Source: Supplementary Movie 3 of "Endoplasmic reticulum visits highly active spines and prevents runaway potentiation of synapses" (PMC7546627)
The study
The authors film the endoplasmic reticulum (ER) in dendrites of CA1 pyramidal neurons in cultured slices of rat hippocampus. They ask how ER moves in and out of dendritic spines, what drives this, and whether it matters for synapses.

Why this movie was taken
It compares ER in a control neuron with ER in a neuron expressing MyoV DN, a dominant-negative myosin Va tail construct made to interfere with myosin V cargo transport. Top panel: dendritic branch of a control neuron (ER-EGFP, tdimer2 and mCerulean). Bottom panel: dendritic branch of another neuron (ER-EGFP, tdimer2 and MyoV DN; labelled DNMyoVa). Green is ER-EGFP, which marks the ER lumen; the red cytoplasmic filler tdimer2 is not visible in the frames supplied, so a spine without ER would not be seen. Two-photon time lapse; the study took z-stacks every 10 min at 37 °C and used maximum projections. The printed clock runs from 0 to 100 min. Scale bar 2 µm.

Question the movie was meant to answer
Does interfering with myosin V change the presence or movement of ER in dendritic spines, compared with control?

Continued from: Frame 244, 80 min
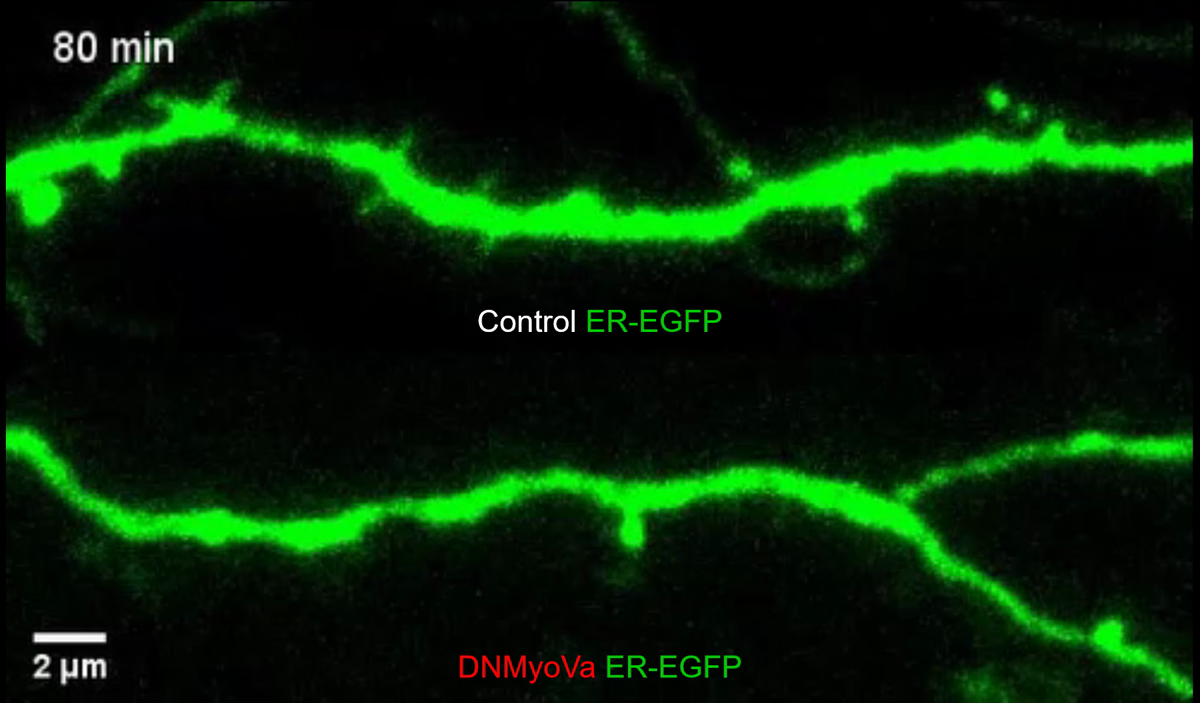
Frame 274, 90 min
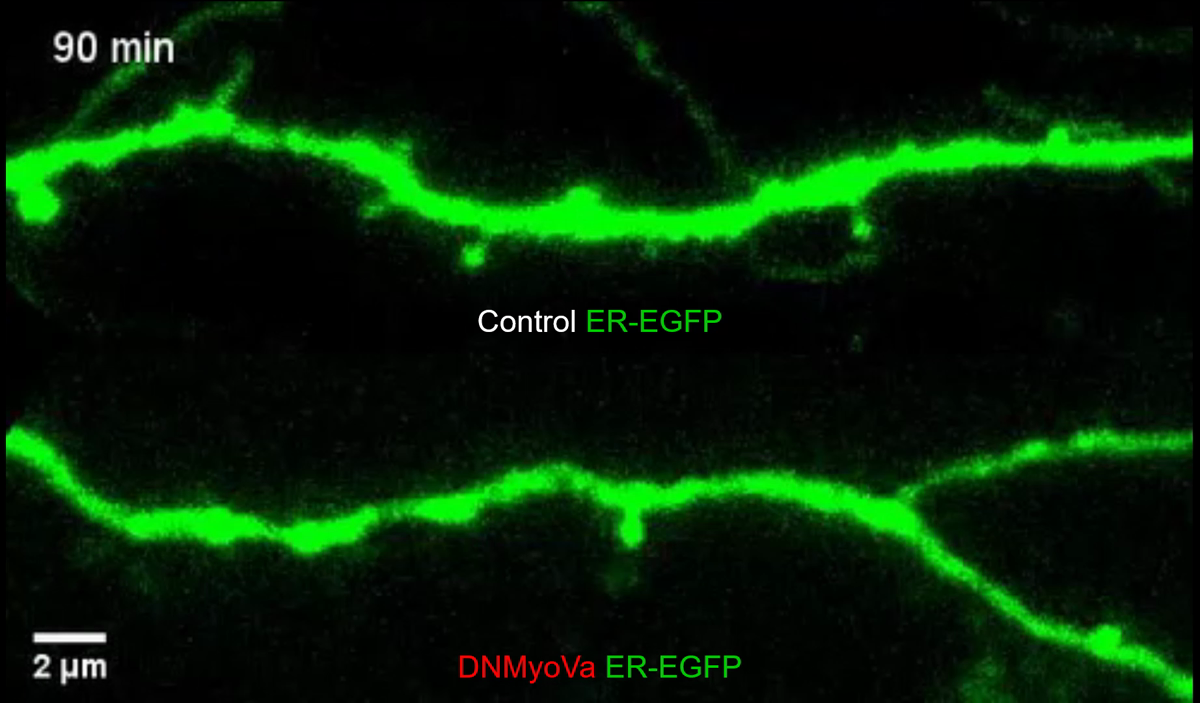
In the control neuron, ER enters another probable spine while several earlier visits continue. Just beyond the descending stretch, where only a short point remained, ER now forms a compact bulb about 1 µm out on a neck too thin to see clearly. A narrow tubule probably passed the neck and its lumen widened in the head. The crest strand keeps lengthening to nearly 2 µm, a reach that could also reflect a filopodium or a long spine growing, while the projection beside it has withdrawn. The ER beneath the rising stretch keeps its bright tip and has advanced by about 0.3 µm. The strand below the descending stretch and the round bulb stay filled, and the stub near one end has withdrawn to a low bump. The far-end spots have vanished and a faint neurite now runs through the place they occupied, which supports their exclusion as entries. A faint diagonal strand below the shaft there lines up with that neurite, so I would not count it either.

In the MyoV DN neuron, the necked bulb persists without a clear new entry. The upper daughter branch's swelling has spread into two and the shaft thins beside the bulb, so ER still redistributes lengthwise while side entry remains rare.

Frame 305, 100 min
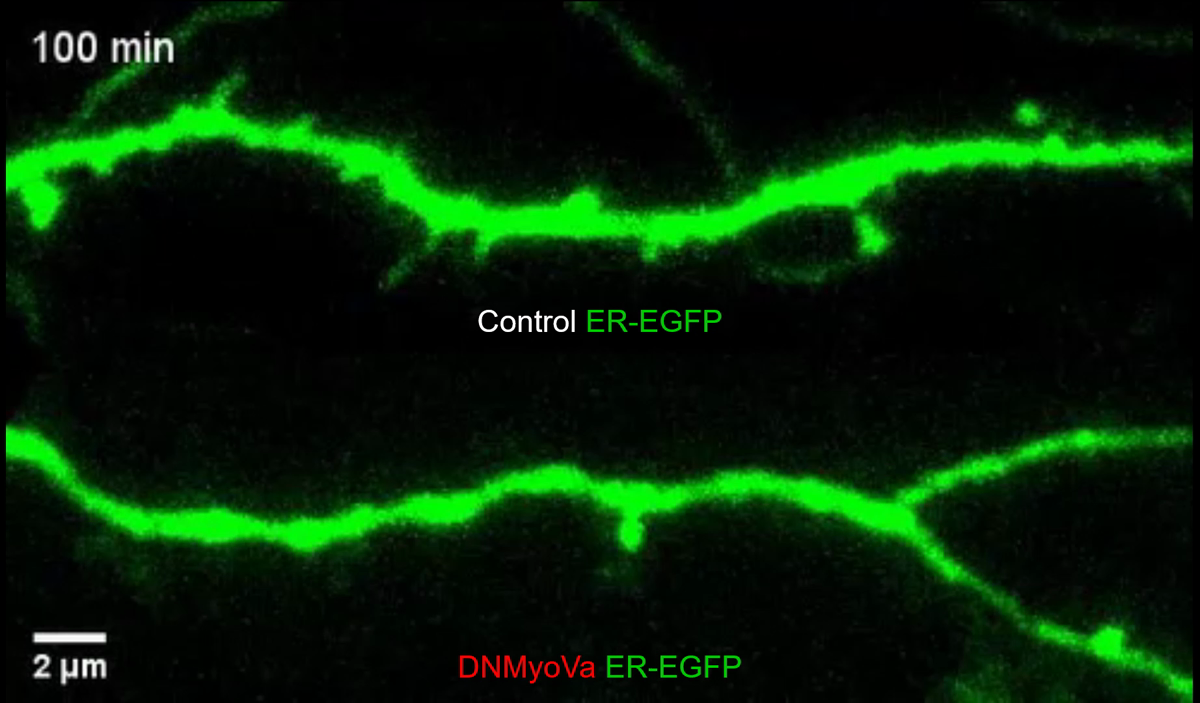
In the control neuron, ER is still trading places among probable spines at the end of the recording. The bulb formed at 90 min just beyond the descending stretch has collapsed to a short stub, so that visit lasted under about 20 min. Beside it, a faint strand now reaches nearly 2 µm from the place entered at 20 and 60 min, while the neighbouring strand below the descending stretch has gone. A new stub leaves the mid-shaft underside, and the crest strand has shortened by about 0.4 µm. Beneath the rising stretch, ER advances by about another 0.5 µm, widens at its tip and fills its neck, so this site probably anchors ER or is refilled repeatedly. A bright spot about 1 µm above the far-end shaft shows no neck and lies on the course the neurite took at 90 min. It is probably not an entry, though ER in a thin-necked spine could look the same.

In the MyoV DN neuron, the same bulb and daughter-branch bump persist without a clear new entry, while ER refills the upper branch junction and thins in the lower branch. Over 100 min, this contrast supports myosin V driving ER entry; both lasting structures predate the recording, so they do not test retention. In dissociated hippocampal neurons a myosin V tail construct left spine number unchanged (PMC6737913), but with one dendrite per condition and no visible filler, differences in spine number or activity remain possible here.

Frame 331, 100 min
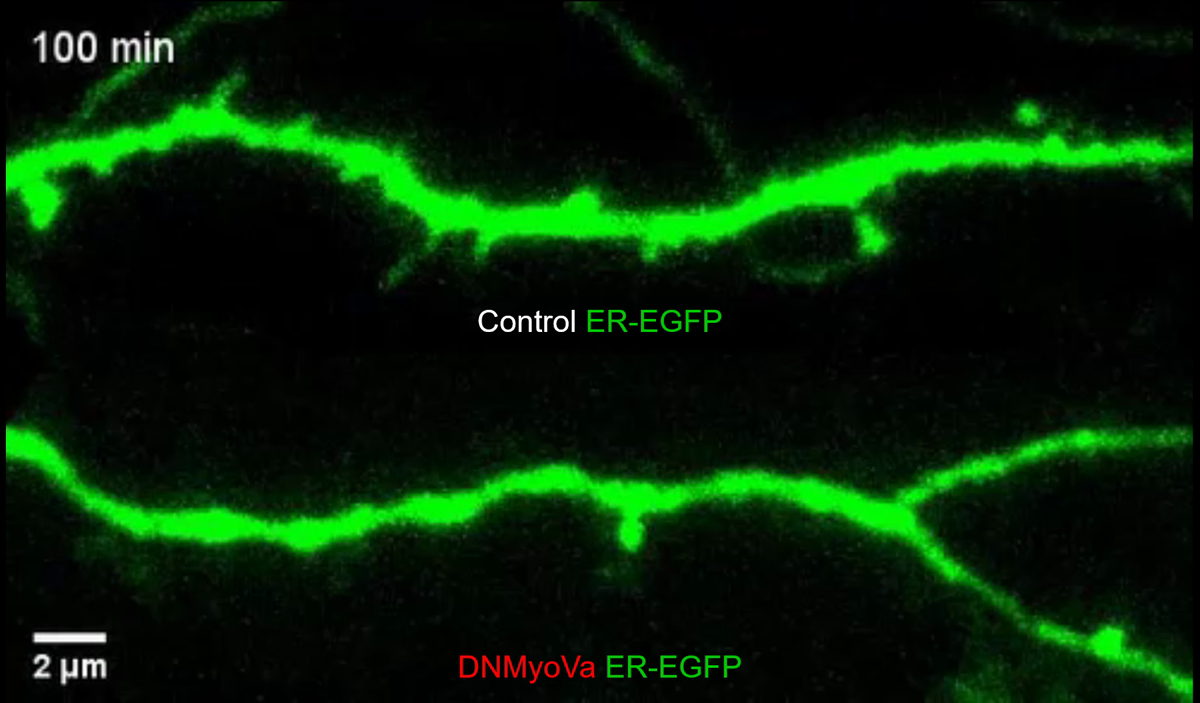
The ER does not visibly change in either neuron, and the clock still reads 100 min, so this is the last time point held on screen. It adds no evidence that any projection is stable. The control's filled projection beneath the rising stretch, its thin strands and the isolated spot above the shaft look as before, as do the MyoV DN neuron's necked bulb and daughter-branch bump.

What this pair of dendrites shows is repeated ER turnover at many probable spines in the control and no clear new entry with the construct, while shaft ER keeps redistributing in both. That fits myosin V pulling tubules along spine actin, but the motor itself is not seen, and altered spines or actin could contribute. Whether ER that is already inside a spine needs myosin V to stay there is left open.

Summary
In CA1 dendrites, a continuous ER network fills the shaft and can send tubules into spines, where ER can handle calcium and support synapses. In the control neuron, ER enters and leaves about ten probable spines. Beneath the rising stretch, a bulb forms by 10 min, shrinks by 20, is a stub by 30 and pulls back by 40; ER forms a bulb again at 50, shortens and dims at 70, then refills and advances from 80 to 100. Visits differ in length. Some appear at one time point and so last under about 20 min; others last 20 min or more, such as a crest strand at 70–100 min and a projection near one end at 30–80 min. A round bulb near that end and a low mid-shaft bump stay occupied for most or all of the movie.

In the MyoV DN neuron, one necked bulb and one daughter-branch bump are present from 0 to 100 min, with no clear new entry, while shaft ER keeps redistributing. This fits myosin V pulling tubules along spine actin, as known in Purkinje cells, but neither motor nor actin is seen here.

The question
Partly. In this pair, ER with MyoV DN occupies fewer side protrusions and makes no clear new entry. Comparing 0, 30, 60, 80 and 100 min shows it: control projections appear, vanish and return, while the same two MyoV DN structures persist. Shaft ER stays plentiful and mobile, so lack of supply is an unlikely cause. ER is not excluded from every protrusion, and because both structures predate the recording, they cannot show whether retention needs myosin V. In dissociated hippocampal neurons, a myosin V tail construct left spine number unchanged but lowered spine synaptopodin (PMC6737913), which makes fewer spines a less likely cause and keeps a role in retention open. Limits remain: one dendrite per condition, no visible filler, and 10 min sampling. The control's ER signal also brightens over the first 30 min, which could make faint strands easier to see, although strands keep vanishing afterwards.

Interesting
First, control ER returns to the same places: beneath the rising stretch (10–20, then 50–100 min) and at the crest (40, then 70–100 min). Some spines may favour entry through their actin or recent activity. I am moderately sure of the recurrence, less so that each is one spine. Imaging the filler every few seconds, then uncaging glutamate at single spines, would test this.

Second, long-lasting ER sits beside brief visits in the control: the round bulb stays while its neighbouring stub extends and withdraws. The bulb may hold a spine apparatus. Persistence is fairly certain, anchorage a guess; synaptopodin labelling and correlative electron microscopy would test it. Blocking myosin V acutely after ER has entered would separate retention from entry.

Third, two sites about 1.5 µm apart below the descending stretch seem to alternate: ER extends from one at 20, 60 and 100 min and from the other at 30–50 and 70–90 min. They may compete for the same local ER, tension or actin. Confidence is low, since chance over eleven time points could produce it; faster imaging with the filler and statistics on neighbouring pairs across many dendrites would decide.

